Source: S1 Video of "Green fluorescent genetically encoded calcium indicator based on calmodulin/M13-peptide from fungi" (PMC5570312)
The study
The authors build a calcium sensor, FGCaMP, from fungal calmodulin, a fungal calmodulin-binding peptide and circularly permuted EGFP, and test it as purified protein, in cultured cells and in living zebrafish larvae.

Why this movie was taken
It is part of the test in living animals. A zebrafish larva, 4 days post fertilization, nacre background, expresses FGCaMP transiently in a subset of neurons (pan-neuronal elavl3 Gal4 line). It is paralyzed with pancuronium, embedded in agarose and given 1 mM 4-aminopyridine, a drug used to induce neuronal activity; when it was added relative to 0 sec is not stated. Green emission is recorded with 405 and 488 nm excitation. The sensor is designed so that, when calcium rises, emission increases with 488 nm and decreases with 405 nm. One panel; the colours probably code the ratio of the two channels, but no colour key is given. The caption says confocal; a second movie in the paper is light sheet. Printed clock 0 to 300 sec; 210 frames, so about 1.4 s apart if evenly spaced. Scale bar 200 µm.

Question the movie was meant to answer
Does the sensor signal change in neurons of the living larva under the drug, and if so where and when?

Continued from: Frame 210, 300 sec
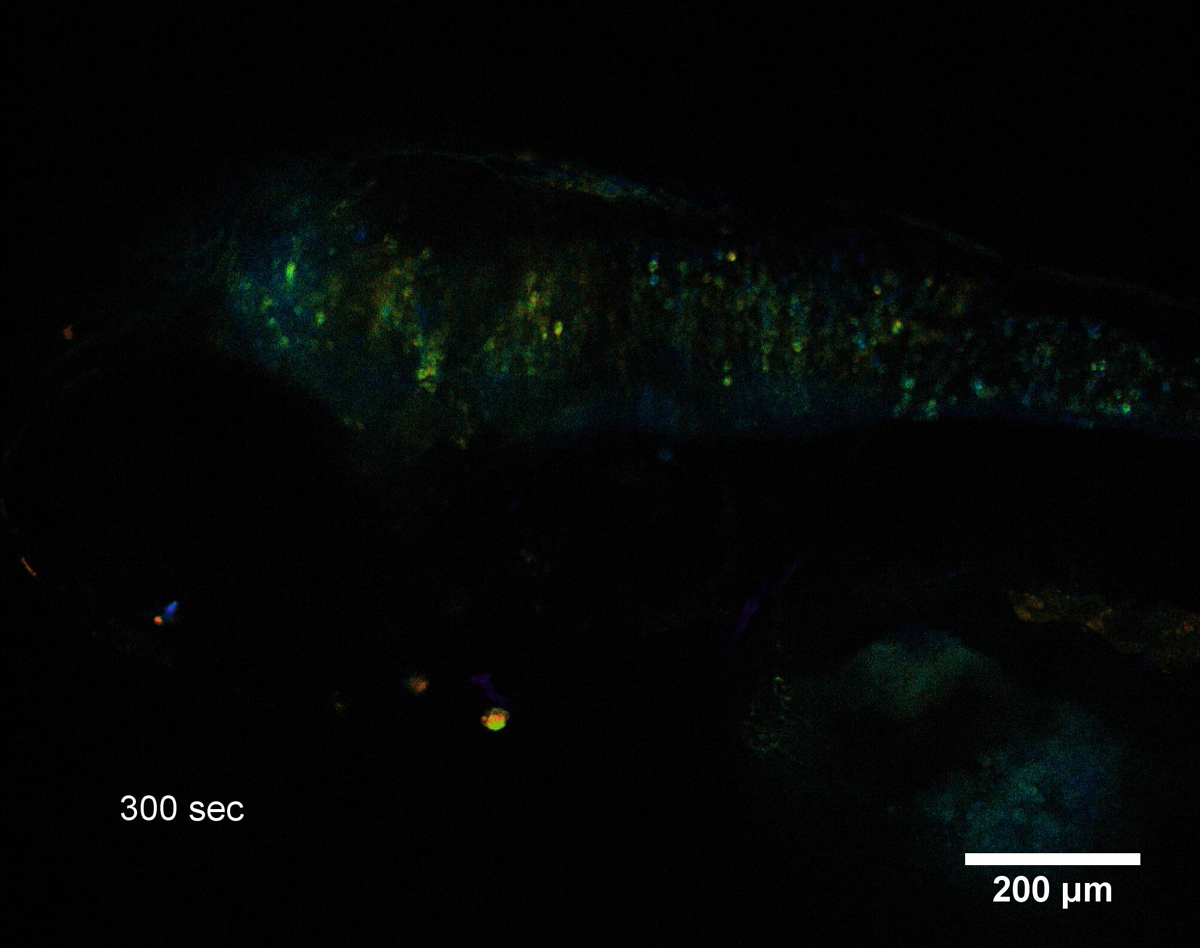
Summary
Neurons take up calcium when they fire and pump it out afterwards; FGCaMP reports the balance. 4-Aminopyridine blocks potassium channels, which prolongs spikes and boosts transmitter release. At 0 sec the larval brain shows no joint activity, and a shift in the first 3 to 5 sec is probably optical, since yolk, gut and skin share it. From 46 to 116 sec, single hindbrain and then cord neurons raise their calcium piecemeal. Between 126 and 129 sec neurons from the mid-hindbrain into the cord rise together, and a probable cranial ganglion below the ear follows by 134. Forward of there the rise travels slowly, crossing the rostral hindbrain from about 131 to 140 sec, reaching the midbrain-hindbrain border by 144 to 146, and the probable optic tectum from about 149 to 155, at roughly 16 µm/s. That slowness suggests stepwise synaptic recruitment, or a potassium- or glutamate-driven wave. Recovery starts in the caudal hindbrain and cord by 146 sec, involves the whole brain by 192, and continues slowly to 300. No second wave appears, perhaps because the circuits are refractory.

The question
The movie answers it partly. The sensor signal clearly changes in neurons under the drug: compare 116 sec, with scattered active cells, with 146, when the hindbrain is strongly shifted and the border region is joining, and 192, when the border and tectal regions are shifted while the caudal hindbrain recovers. The 126 to 129 sec frames show the joint onset. The steady yolk and the region-by-region timing favour calcium over optical drift. The movie does not show that the drug caused it: there is no drug-free period, control larva or known addition time, and the paper's other zebrafish movie is also under the drug. Nor can it convert the display to calcium concentration, because there is no colour key or separate channel.

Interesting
1. The forward wave is far slower than axonal conduction, although the mid-hindbrain and cord ignite within about 3 s of each other. In other larvae 4-aminopyridine gave brief, small transients confined to cerebellum and hindbrain (PMC6424556), or a relatively slow progression across the brain (PMC5529444), and cardiac arrest gave a hindbrain-to-forebrain calcium wave (PMC5583756). Seizure spread, spreading depolarization or failing oxygen supply are therefore all possible. I am confident of the order, but not the mechanism. Heartbeat and field recording, potassium imaging and glutamate-receptor blockers would separate these.

2. No region returns to its ratio before recruitment, and the rostral hindbrain and midbrain-hindbrain border end furthest from it. Slow calcium clearance, residual firing or an optical change could explain this. I am moderately sure of the first two, because the yolk hardly shifts. Longer recording, drug washout and a calcium-insensitive sensor would test it.

3. A few isolated labelled spots in the ventral head and around the eye shift mostly between about 80 and 215 sec and then stay high, without following the brain's recovery. They also brighten more than twofold, which bleaching alone would not do. They could be stressed cells losing calcium control, or autofluorescent material moving into focus. The shift is clear, but its calcium origin is uncertain. Cell-type and death markers, plus unlabelled and drug-free siblings, would help.

